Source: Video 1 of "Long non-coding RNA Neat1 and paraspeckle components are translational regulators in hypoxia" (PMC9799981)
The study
The authors use HL-1 cells, a mouse atrial cardiomyocyte line, to look for factors that control translation of selected mRNAs through internal ribosome entry sites (IRESs) when oxygen is low. They use luciferase reporters, knock-downs, RNA imaging and proteomics.

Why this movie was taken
It documents the state and phenotype of the cultured cells used for the experiments. The cells are grown at high density in Claycomb medium, on flasks coated with fibronectin and gelatin in the general protocol. The movie is a single greyscale panel that looks like transmitted light, with no visible fluorescent marker or label; the imaging mode is not stated. Enlargement is given as 40X. No scale bar, clock or frame interval is given, so playback speed relative to real time is unknown. No hypoxia, knock-down or reporter is mentioned for this movie; the cells are presumably untreated, but this is not stated.

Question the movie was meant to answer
What does a dense HL-1 culture look like live, and what behaviour, if any, do the cells show over the recording?

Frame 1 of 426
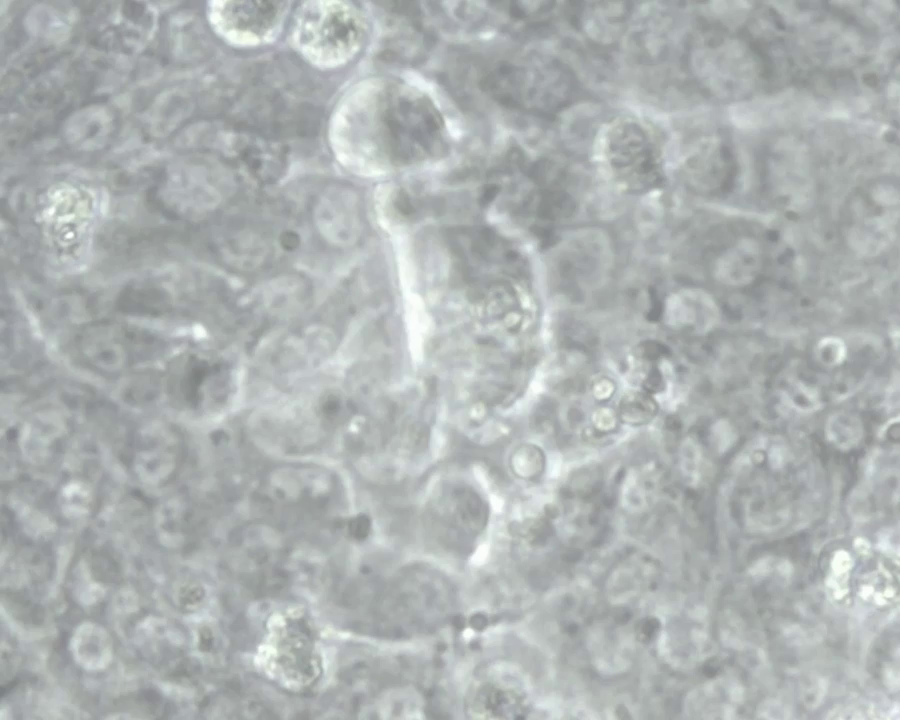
The system is a packed sheet of HL-1 cells, mouse atrial cardiomyocytes that keep dividing in culture yet retain much of the cardiac programme. In other work, confluent HL-1 cells fire spontaneous action potentials. Calcium entering through membrane channels releases more from the sarcoplasmic reticulum, myofibrils shorten, and gap junctions carry the excitation to neighbours, so a coupled patch contracts together. Density matters because it supplies those contacts, while fibronectin and gelatin give integrins an anchor to pull against. The movie can show whether this culture still has such contractile behaviour before the cells are used to study translation under hypoxia.

Here the cells have closed into a continuous layer, with oval nuclei containing nucleoli lying close together and few gaps between them. Contrast comes from refractive index and thickness, so the bright ridges bordering some central cells are probably raised or overlapping edges, perhaps under tension. Several rounded, highly refractile cells sit on the sheet; they could be mitotic, loosely attached or dying, and the granular, vesicle-filled ones look more like dying cells or debris. The large smooth dome near the centre may be a bleb or a swollen cell. A single frame cannot reveal beating, which requires repeated shortening and relaxation.

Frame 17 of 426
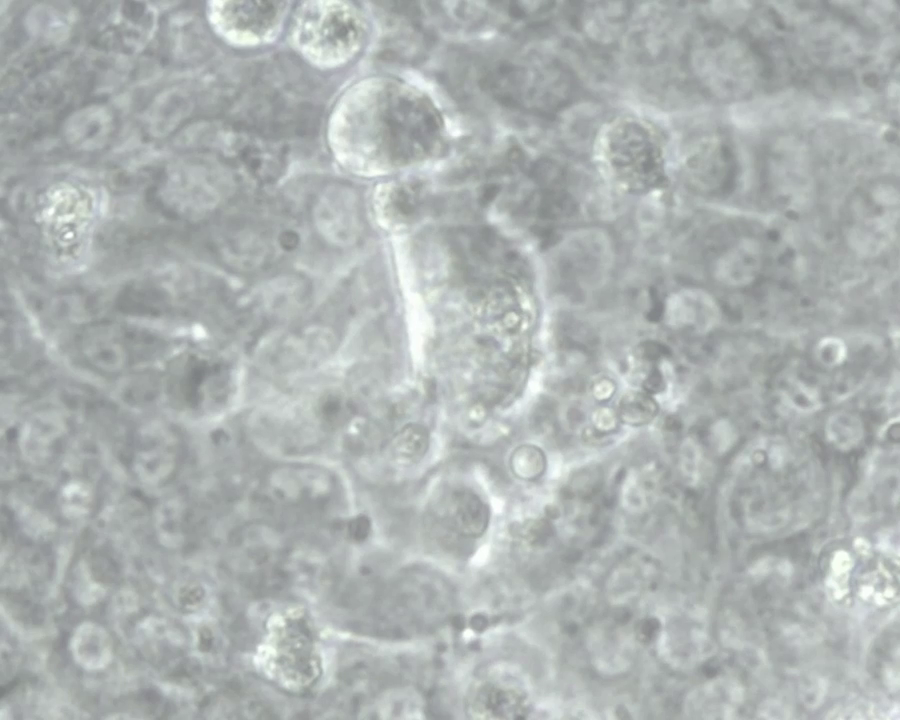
The central cells have probably let go of a pull that was already under way when the movie began. Until frame 13 the large rounded cell (the dome of the first frame) sits slightly toward the ridge-bounded cell and the small body beneath it is poorly outlined. At frame 14 the rounded cell slips back, the small body regains its outline and the vesicles sharpen, and the patch then keeps that shape. A granular body beyond the ridge-bounded cell's opposite end regains detail a little sooner, at frame 7. Myofibrils that were shortened may be releasing, so that stretched attachments recoil. The new detail is mainly in the moving cells, so compression at the start of the file is unlikely to explain all of it.

Each camera image is held for six or seven frames, so the release looks like a step and its true speed is hidden. One release does not make a rhythm. Nuclei well away from the patch hold position, so the sheet as a whole is not shortening. The dome now looks rounder and textured inside, favouring a rounded or swollen cell over a smooth bleb.

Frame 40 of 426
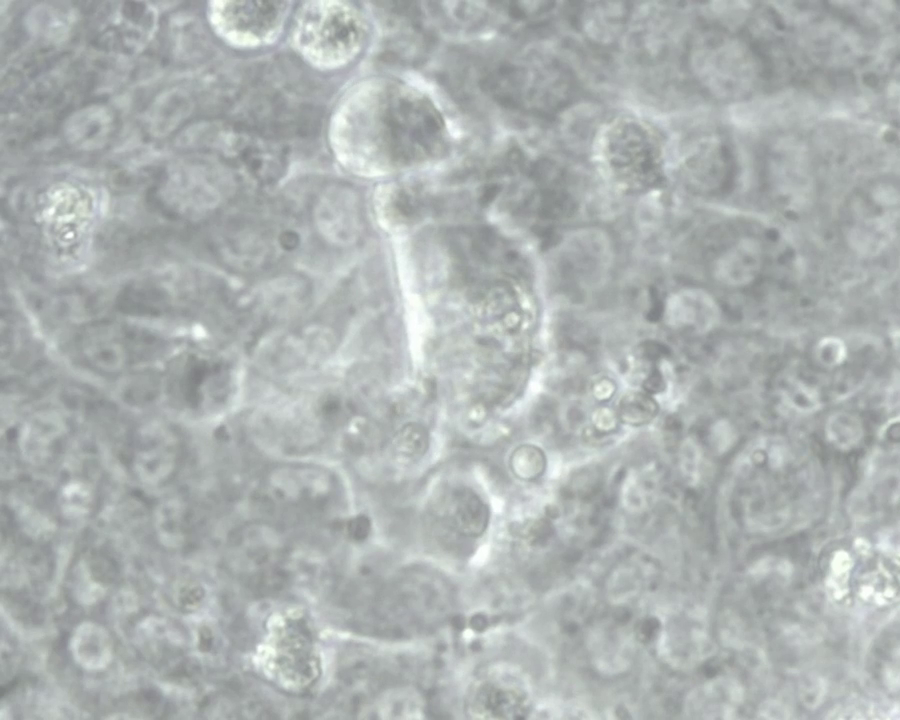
The central patch rests until frame 33, then pulls inward, which makes contraction a real possibility. At frame 34 the granular body beyond the ridge-bounded cell's far end loses its outline and the tissue there moves toward the patch. By frame 40 the large rounded cell at the other end has moved clearly toward the ridge-bounded cell, and the granular cell to its side has moved the opposite way, toward it. Opposite motions on two sides mean that the tissue between them shortens, which drift of the field could not do. Probably cytosolic calcium has risen and myofibrils are pulling on cell contacts and the matrix.

The far end appears to lead the rounded cell's end. If the camera exposes each image row by row, that alone could create such a delay, so it should not be read as conduction. Cells around the rounded cell move with it, while nuclei farther away barely shift. With the release seen by frame 14, the patch has now let go once and pulled once; a return is needed to call this a beat.

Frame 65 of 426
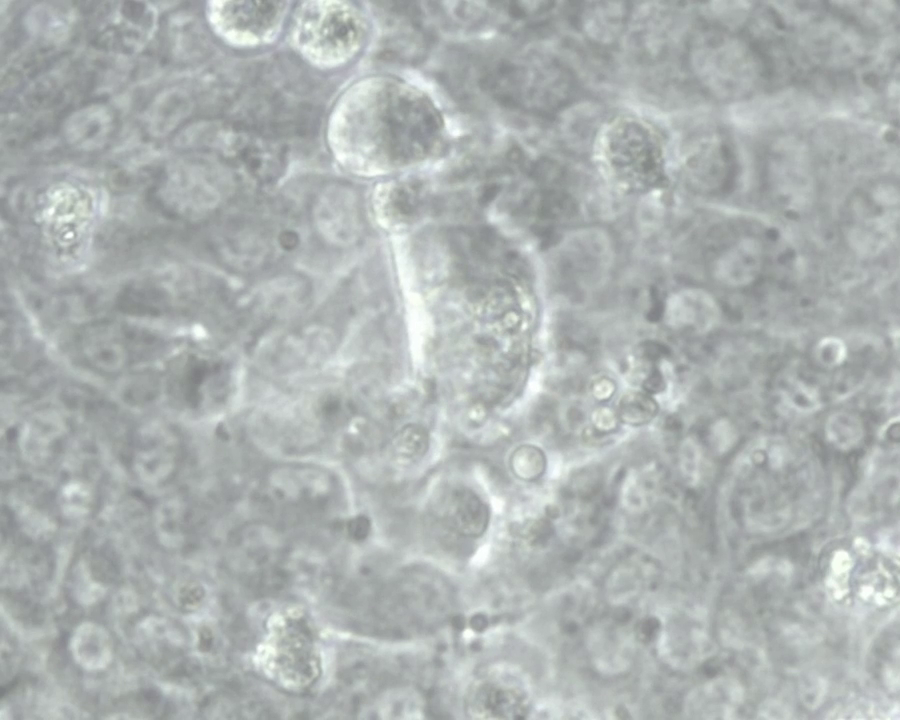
The central patch relaxes and completes one pull and return. It stays pulled until frame 46, and at frame 47 the large rounded cell slips back from the ridge-bounded cell, the granular cell to its side moves back outward, and the small body beneath the rounded cell regains its outline. Then everything rests. Probably calcium is pumped back into the sarcoplasmic reticulum, cross-bridges detach and stretched attachments recoil, carrying the cells that lie on the sheet with them. The rounded cell may thus be a passive marker of shortening below it, though it could also contract itself.

The convergence and separation of the two cells make this a true contraction cycle, small as it is. The patch returns close to the resting shape it had before frame 34, as expected of elastic recoil rather than migration. Cells beside the rounded cell move with it, but nuclei farther out stay nearly in place, so the active shortening is regional. Another release was seen by frame 14, so a rhythm is possible; a third event is needed to test it.

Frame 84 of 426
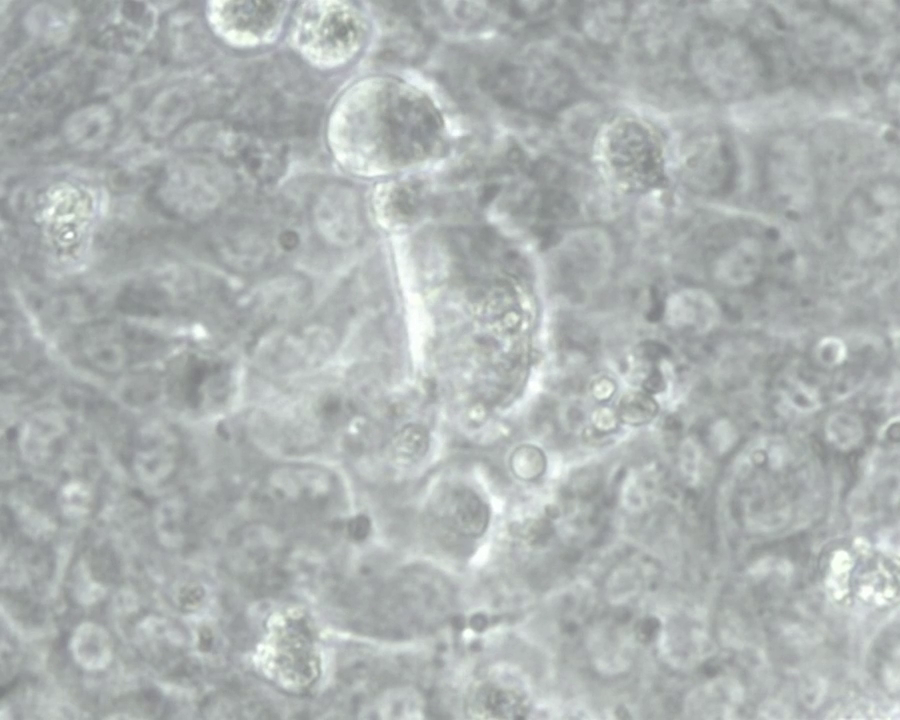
The central patch contracts and relaxes again, so it is beating. It is still at rest at frame 66. At frame 67 the granular body beyond the ridge-bounded cell's far end softens and the tissue there draws inward. At frame 74 the large rounded cell moves toward the ridge-bounded cell, the small body beneath it loses its outline, and the granular cell to the side moves toward the rounded cell. By frame 80 all have returned. A calcium pulse probably engages the myofibrils and reuptake then lets the stretched attachments recoil.

The stages match those of the previous beat and come about 33 frames later, which suggests spontaneous pacing by a cell in the patch or coupled to it. Rest takes up most of the interval between pulls, giving calcium stores time to refill. The small body blurs only while the cells around it move, so its softening is part of the twitch. The rounded cell's excursion is larger than last time, but each beat is caught by only one or two camera images, so peak force cannot be compared.

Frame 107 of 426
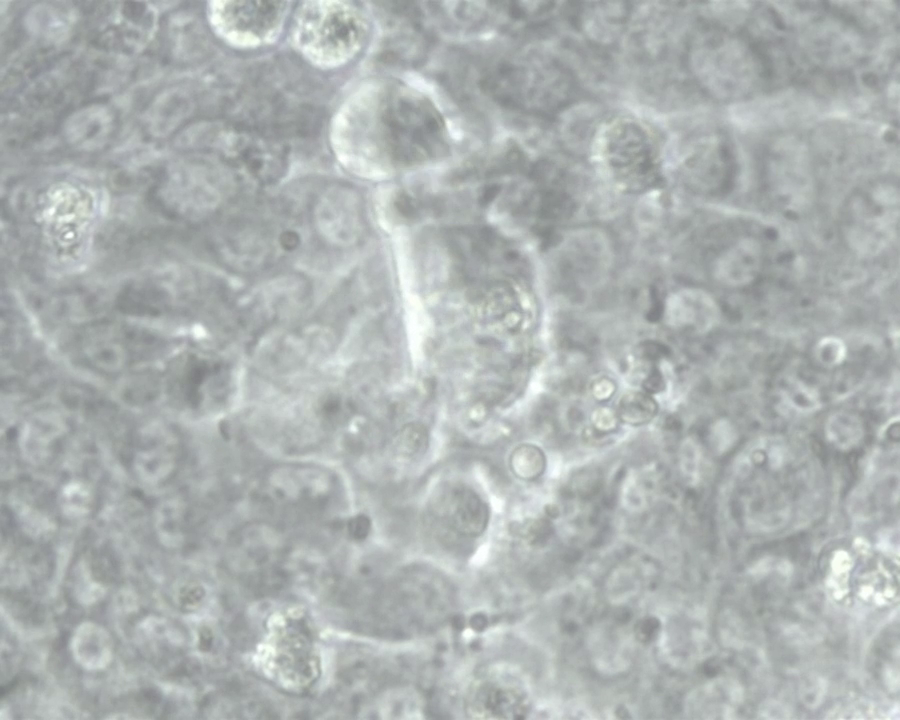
The central patch contracts once more, a third pull at the same spacing, so regular beating is now the best explanation. It rests from the release at frame 80 until frame 99. At frame 100 the granular body beyond the ridge-bounded cell's far end begins to soften. At frame 107 the large rounded cell slides clearly toward the ridge-bounded cell, the small body between them loses its outline and the vesicles shift and blur. The granular cell to the side moves the opposite way, toward the rounded cell, so the tissue between them shortens.

The rounded cell's pulls appeared at frames 40, 74 and 107, about 33 frames apart, as a pacemaker-like cell firing steadily would produce. Each action potential probably triggers calcium release from the sarcoplasmic reticulum, and myofibrils then tug the patch and tilt the cells resting on it. More distant granular cells and nuclei stay sharp and nearly in place, which argues for regional motion over compression or a focus shift. Relaxation has not yet been seen this time.

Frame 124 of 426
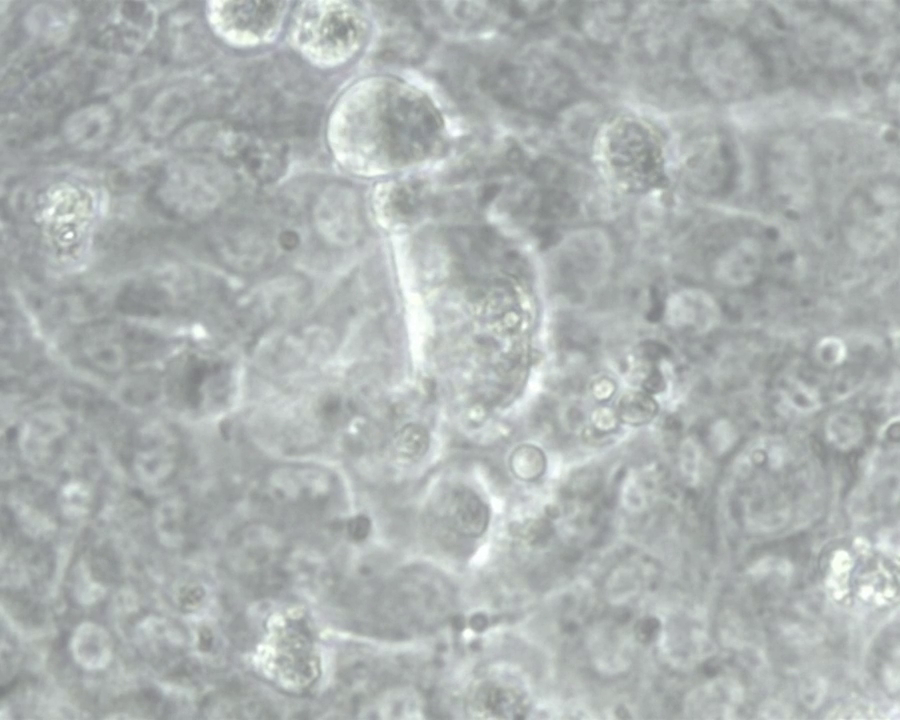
The central patch relaxes, completing another pull and return. It holds its pulled state through frame 113, then lets go by frame 114: the large rounded cell slips back from the ridge-bounded cell, the granular cell to its side moves outward, the small body regains its granular outline and the vesicles sharpen. The patch then rests. It returns to within a small fraction of the stroke, which suggests elastic recoil. Probably calcium is pumped back into the sarcoplasmic reticulum, cross-bridges detach, and stretched attachments restore the resting length.

The hold and release look step-like because each camera image lasts six or seven frames, so contraction and relaxation speeds cannot be read from them. The motion is not limited to one cell: neighbours around the rounded and granular cells are displaced too, and fade into nearly still nuclei farther out. In other work the parent HL-1 line is functionally mixed, with pacemaker current in only about a third of cells tested [PMC3938655], and spontaneously contracting cells form clusters within dense, layered cultures [PMC4490601]. A regional beat is therefore expected.

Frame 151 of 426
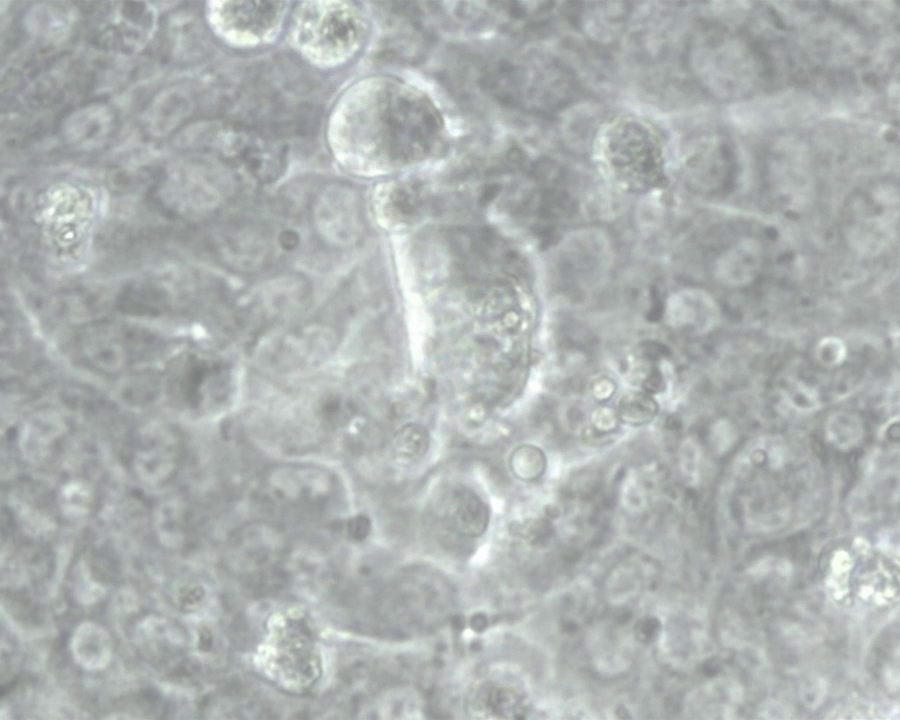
The central patch beats again, with the whole twitch inside the interval. At frame 134 the tissue beyond the ridge-bounded cell's far end begins to draw inward. At frame 140 the large rounded cell is pulled toward the ridge-bounded cell, the small body beneath it loses its granular outline and the granular cell to the side moves toward the rounded cell. By frame 147 all are back and stay there. The strong pull is caught in a single camera image, so it lasts about seven frames or a little more, with a much longer rest. That fits a brief calcium pulse that shortens myofibrils, followed by reuptake and recoil.

The rounded cell's pulls now fall at frames 40, 74, 107 and 140, each 33 or 34 frames apart, as steady pacing would give. The motions of the rounded and granular cells are opposite and reverse together, which periodic refresh of the video could not produce. Nuclei far from the patch move very little, so contraction does not visibly involve the whole sheet.

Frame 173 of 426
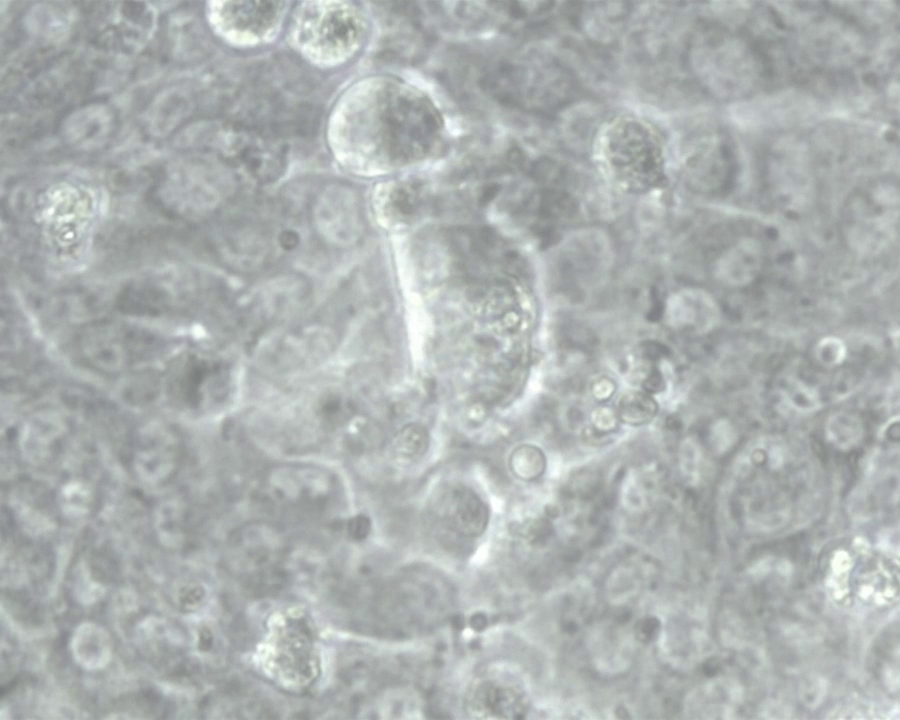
The central patch stays essentially at rest, with no new full twitch after the pull and return of frames 140 to 147. The large rounded cell, the granular body beneath it and the vesicle cluster hold the relaxed positions they recovered. Only near frame 167 does the tissue beyond the ridge-bounded cell's far end move inward, and by a small fraction of its usual stroke. This is the patch's diastole: cytosolic calcium is probably low, cross-bridges are mostly detached, and a pacemaker-like cell may be slowly depolarising toward threshold, which transmitted light cannot show.

The quiet also shows that the patch recoils to a stable resting position rather than creeping, which argues against slow migration or stage drift as the source of the earlier displacements. It is consistent with the rhythm of 33 to 34 frames, since the next pull of the rounded cell would be due at about frame 174, just beyond this interval. A twitch there would support regular pacemaking; continued stillness would favour irregular firing.

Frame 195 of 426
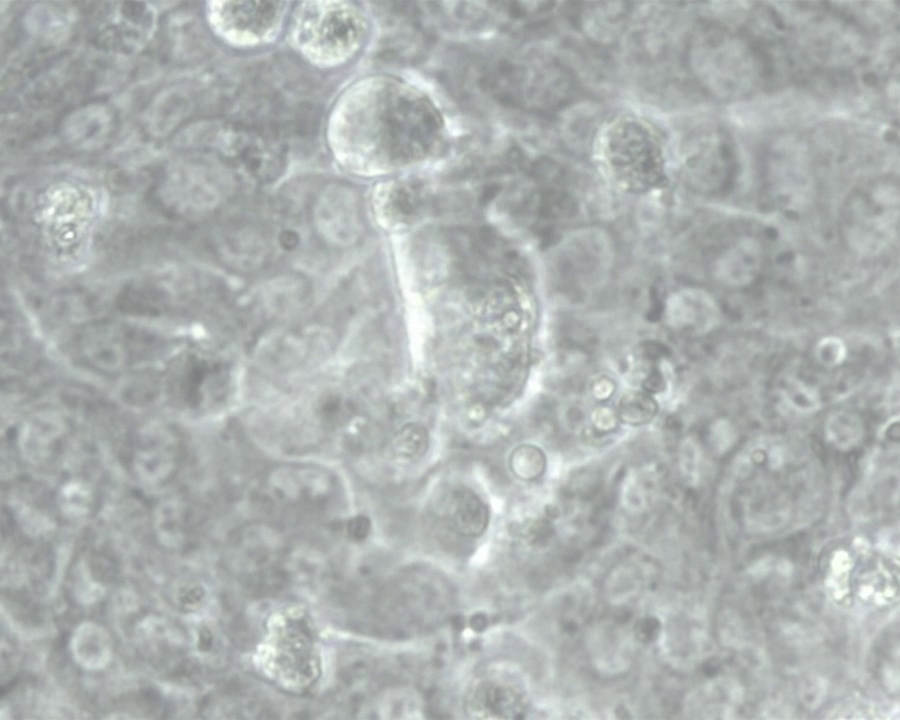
The central patch beats again when predicted, so regular pacing is now well supported. From frame 174 the large rounded cell is pulled toward the ridge-bounded cell, the granular cell to its side moves toward it, the small body beneath it loses its granular outline and the vesicles blur. By frame 180 all have recovered, and the patch rests through frame 195. The beat falls almost entirely in one camera image, lasting six frames on screen, so only a rough limit on its duration can be given.

The rounded cell's pulls near frames 107, 140 and 174 are evenly spaced, which suggests that a pacemaker-like cell, in or coupled to this patch, reaches threshold at a steady rate. Each action potential would release calcium and briefly engage the myofibrils, before reuptake lets the patch recoil. The rounded and granular cells converge and separate by similar distances, so the tissue between them shortens. Cells beside them are displaced too, while nuclei far from the patch move little; excitation may still spread further than visible shortening.

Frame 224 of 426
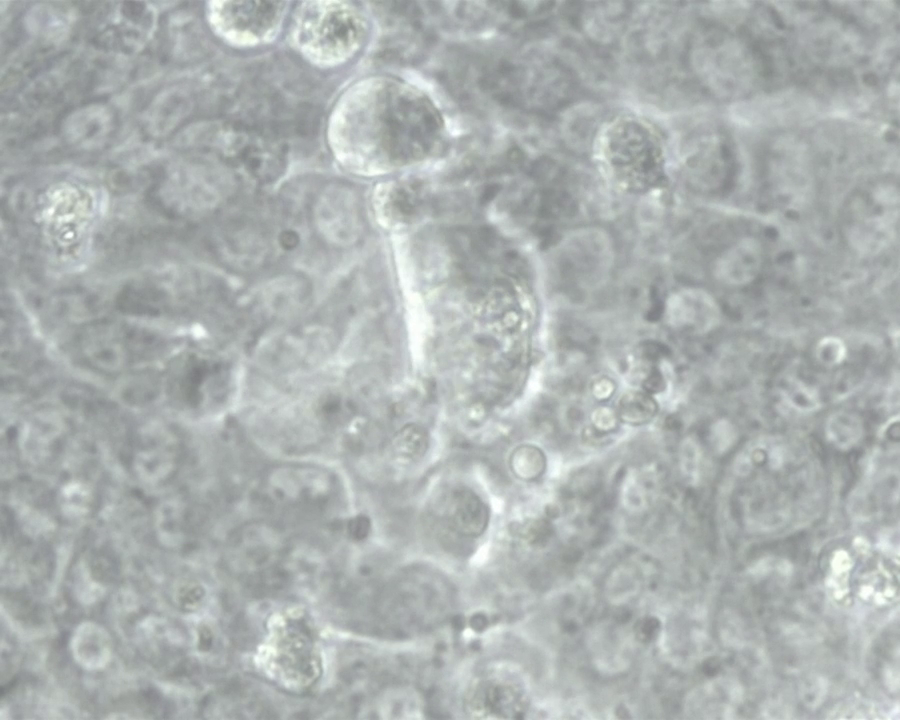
The central patch beats again close to schedule, so steady pacing gains support. It is at rest until frame 206, pulled from 207 through 213 and essentially back by 214, then quiet. The large rounded cell again moves toward the ridge-bounded cell, while the small body beneath it and the vesicles blur. The granular cell to the side moves the opposite way by a comparable distance. Such convergence means that the tissue between them shortens, which drift of the whole field could not produce. At the other end of the ridge-bounded cell, tissue is pulled inward too, so the motion points toward the patch from several sides, as a contracting centre would cause.

This pull comes about 33 frames after the last, as before. Probably each action potential releases a similar calcium pulse, and reuptake lets the stretched attachments restore the same resting shape. Cells next to the rounded and granular cells are carried inward, by less with distance, while nuclei far from the patch scarcely move. The active shortening is therefore regional, and its neighbours are at least partly pulled along.

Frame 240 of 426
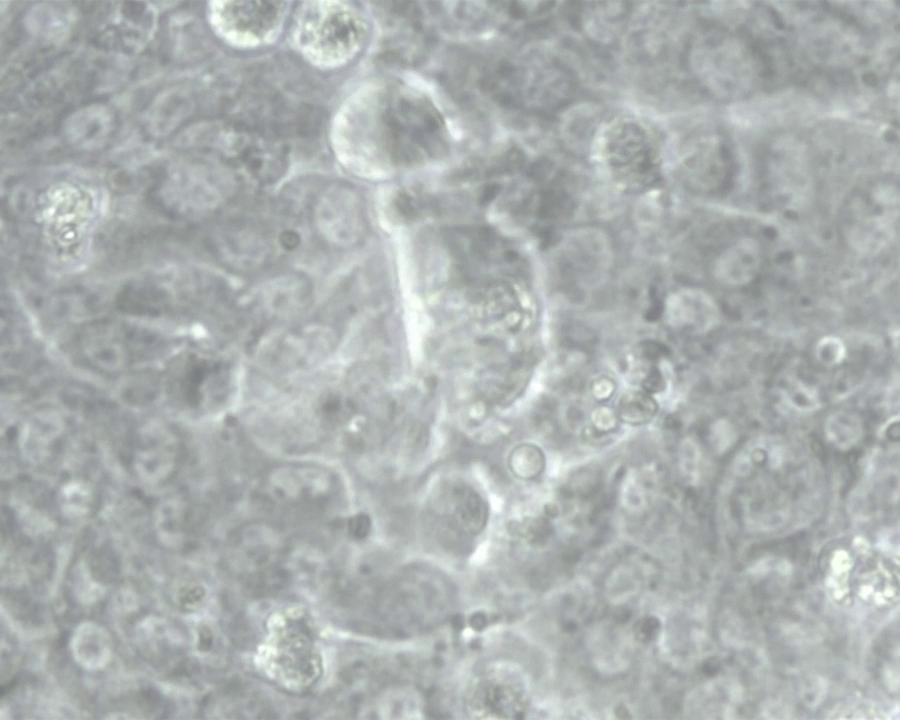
The central patch contracts again on schedule, at rest through frame 239 and pulled at frame 240, about 33 frames after the last twitch. A pacemaker-like cell probably reached threshold again, and the calcium pulse is now engaging the myofibrils; relaxation has not yet been seen this time.

The large rounded cell and the granular cell to its side move toward each other by comparable distances, repeating the last beat, so the tissue between them shortens. The small body under the rounded cell loses its outline and is drawn toward the ridge-bounded cell. Another granular body beyond that cell's opposite end loses its outline too and is drawn inward. Both ends approach each other, so the contraction runs along the ridge-bounded cell as well as across to the granular cell. The blur may come from tilting or motion during exposure. The inward pull also reaches cells around the patch, weakening with distance; nuclei far away move only slightly. The recent spacings are all 33 or 34 frames, which fits steady pacing, and nothing suggests acceleration.

